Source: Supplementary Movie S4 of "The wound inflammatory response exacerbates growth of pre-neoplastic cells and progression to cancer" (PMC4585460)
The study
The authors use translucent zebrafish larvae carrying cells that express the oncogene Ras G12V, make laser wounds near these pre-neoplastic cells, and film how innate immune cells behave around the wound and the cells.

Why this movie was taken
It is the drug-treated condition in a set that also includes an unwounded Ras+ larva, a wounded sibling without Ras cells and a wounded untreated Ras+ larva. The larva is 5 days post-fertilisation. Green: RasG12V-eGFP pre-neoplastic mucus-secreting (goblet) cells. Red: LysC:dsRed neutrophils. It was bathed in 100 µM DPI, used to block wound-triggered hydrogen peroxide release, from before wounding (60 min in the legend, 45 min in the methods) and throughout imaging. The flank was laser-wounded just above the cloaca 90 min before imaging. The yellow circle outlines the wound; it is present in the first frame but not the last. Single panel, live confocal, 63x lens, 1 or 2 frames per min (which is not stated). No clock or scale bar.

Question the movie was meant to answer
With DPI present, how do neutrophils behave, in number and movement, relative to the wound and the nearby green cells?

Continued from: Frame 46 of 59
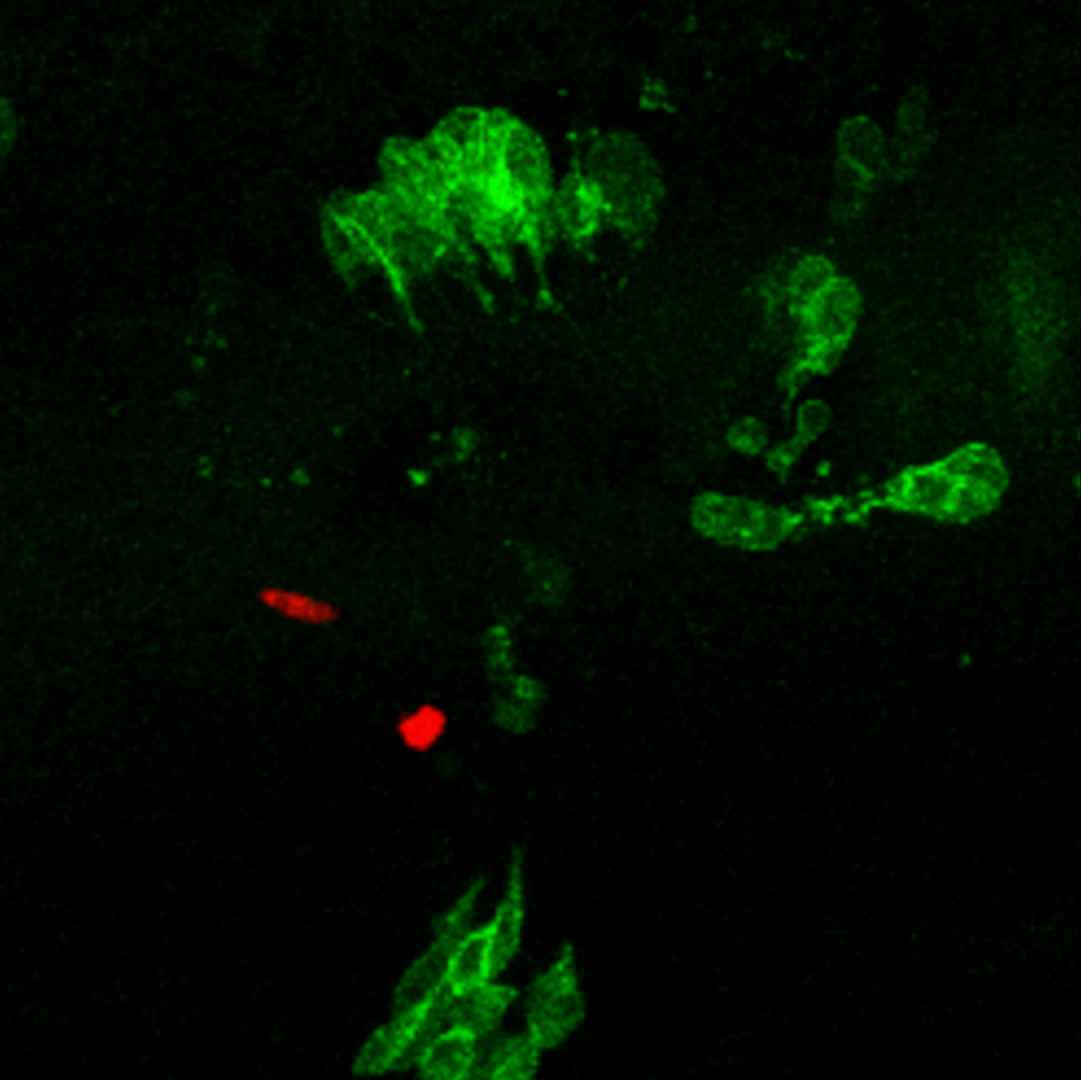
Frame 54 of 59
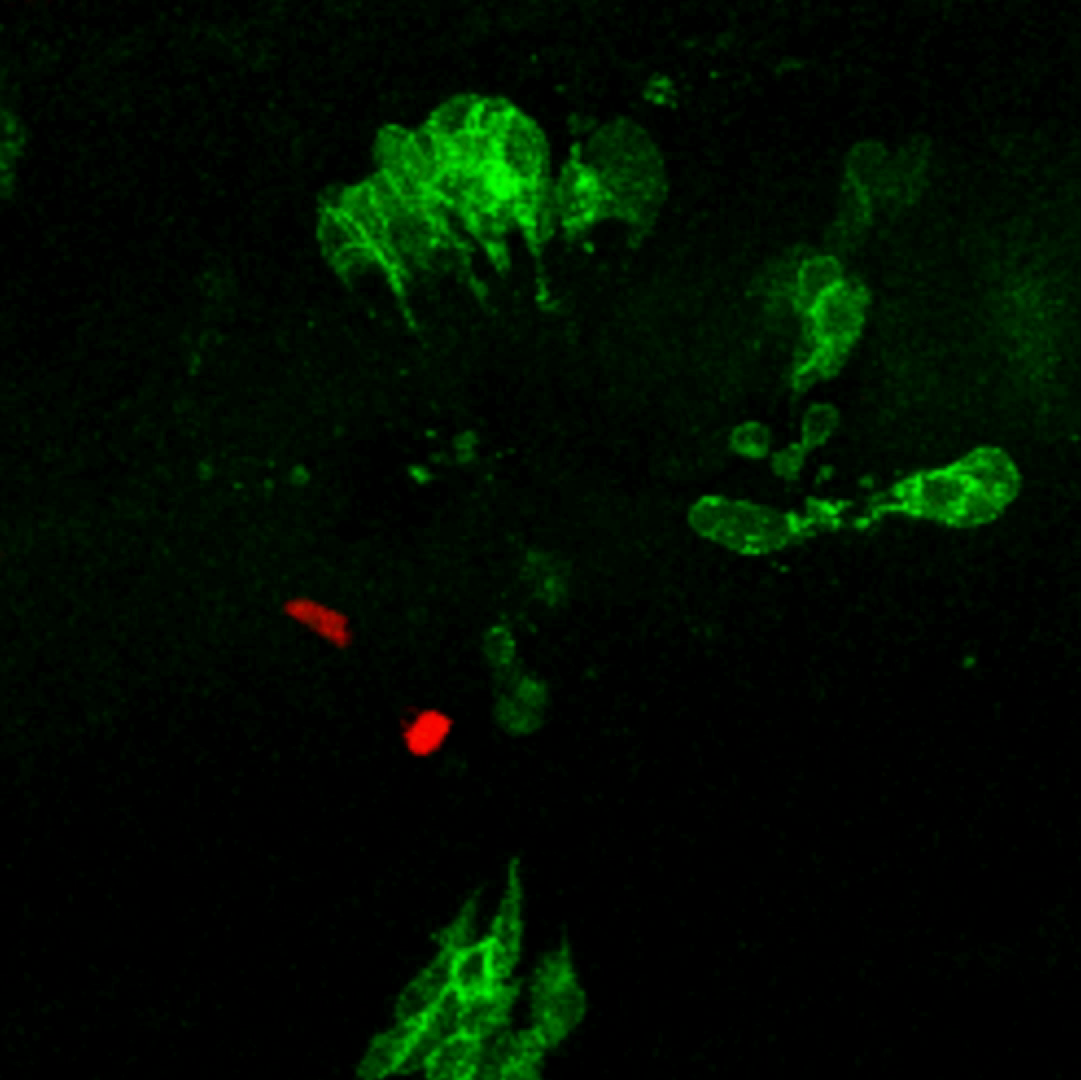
The outer neutrophil keeps crawling and now steers. Its body advances by roughly a third of its length, again beyond tissue drift, while the spindle rotates and its leading end becomes broader and blunter. Its rear follows, so adhesion release and contraction still work. Broadening at that end probably reflects a more stable actin-rich front, which makes the earlier advance less likely to have been an isolated lurch.

The turn points the cell toward the other neutrophil and gains it little ground on the wound. A neutrophil-derived signal could explain this (in other wounds, neutrophils attract one another with leukotriene B4), but so could tissue geometry or random patrol; one slow cell cannot decide.

The nearer neutrophil stays compact beside the wound-edge remnant, with only a fine fringe facing its partner. Still no neutrophil arrives, and neither touches the intact Ras cells. DPI therefore leaves crawling and turning possible, though perhaps slowed, without visible wound-directed recruitment.

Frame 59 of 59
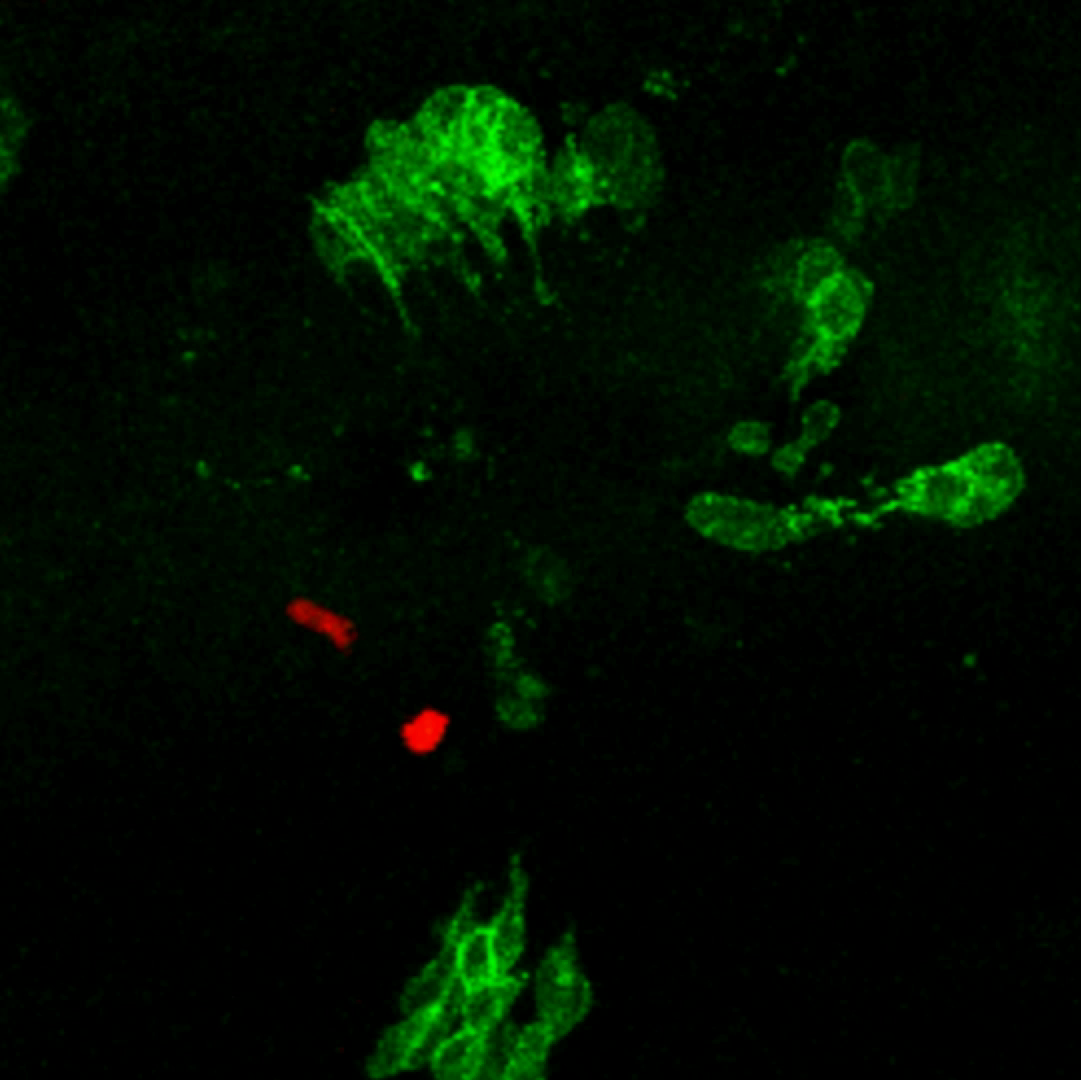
The outer neutrophil pauses after its short crawl: over these 2.5 or 5 minutes it gains no ground beyond tissue drift. It narrows in the middle, leaving a blunt, knobbed leading end and a rounded rear, as if cytoplasm is being held at both poles. The broad front seen earlier therefore did not sustain travel. The nearer neutrophil stays put as its fine fringe flares once more and then retracts into a lumpy, compact outline.

The Ras-cell remnants in and beside the wound keep their overall form, with no clear further break-up or clearance, and the other Ras cells stay intact and uncontacted.

Across the whole movie, only these two neutrophils appear; neither enters the wound or visibly engages a Ras cell. The cell that began nearer has backed off by about one body diameter, mostly early on, while the outer one has come in to a similar distance. With DPI they reshape, steer and crawl in brief bouts, which fits lost hydrogen peroxide guidance. Partial inhibition of their own motility remains possible, although earlier work found leukocyte motility otherwise normal under this dose (PMC3001901), and low recruitment can be attributed to DPI only by comparison with untreated wounded larvae.

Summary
Wounded zebrafish epithelium normally releases hydrogen peroxide, which helps recruit neutrophils, and Ras cells can use the same cue (PMC3001901). DPI should block its production. The movie spans about 29 or 58 minutes, starting 90 minutes after wounding. Only two LysC:dsRed neutrophils appear, both outside the wound. The nearer one sends out and withdraws long processes until about frame 38 (18 or 37 minutes), then stays mostly compact; beyond tissue drift it backs away from the wound by about one body diameter, mostly before frame 22. The outer one reshapes and shifts slightly, then crawls obliquely from frames 38 to 54 (18–27 or 37–53 minutes), closing on both the wound and its partner before pausing. By the end the two are about equally far from the wound. Their actin and contractile machinery therefore still supports movement, but in brief, slow bouts.

Two dim RasG12V-eGFP cells at the edge of and in the wound collapse, between frames 3 and 4 and between frames 7 and 8 (within 3.5 or 7 minutes), probably from delayed laser damage. A neutrophil arm reaches toward the first at that moment without visible contact; no neutrophil is near the second. Their remnants persist without visible clearance, while the other Ras cells stay intact and untouched.

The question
With DPI present, two neutrophils are seen in every frame. Neither visibly enters the wound or contacts an intact Ras cell. They remain motile: the nearer mainly reshapes and retreats slightly, and the outer covers about three-quarters of a body length late on (frames 38–54), heading between the wound and its partner.

The companion movies show what is missing. In the untreated wounded Ras larva (Movie S3), seven or more neutrophils are present at the start and well over a dozen later, many touching Ras cells; the wounded sibling without Ras cells (Movie S2) holds a dense cluster at one site, probably its wound. The unwounded Ras larva (Movie S1) shows only about two to six, some beside Ras cells. The DPI-treated larva thus looks closer to unwounded than to wounded, as expected if hydrogen peroxide guidance is lost.

This is one larva per condition, so few local neutrophils could also explain the count. Direct slowing by DPI is not excluded, but earlier work found leukocyte motility otherwise normal at this dose (PMC3001901), and neutrophils in the untreated, unwounded larva can also stay nearly still. The outline is missing after the first frame, so later wound position is inferred from neighbouring tissue.

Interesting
1. The outer neutrophil closes roughly a quarter of its gap to the other (frames 1–59). This could be neutrophil-to-neutrophil attraction, for example through leukotriene B4, but it approaches the wound at the same time, so a residual wound cue fits as well. Confidence is low, from one cell. Blocking LTB4 receptors and tracking many pairs, corrected for drift, would test it.

2. Two Ras cell bodies joined by a beaded bridge move apart by about a third of their spacing, and the bridge thins (frames 2–59). Most of the motion is in the body farther from the wound. They could be migrating daughters of an incomplete division, or one cell stretched by tissue movement. The separation is fairly certain; the cause is not. Membrane and nuclear markers, with myosin inhibition, would help.

3. In the large Ras cluster beside the wound, bodies shift away from it while fine wound-facing processes lag behind, moving half as far or less, and look longer (frames 14–59). A separate Ras cluster on the wound's other side shifts in the same direction, so much of the movement is probably shared tissue motion, such as rolling of the larva, rather than retreat from the wound. The lagging tips could be adhesion to tissue under tension, active protrusion, or a changing viewing angle. Confidence is moderate for the lag and low for the mechanism. Full z-stacks, an actin reporter and laser cutting of processes, with and without DPI, would distinguish these.

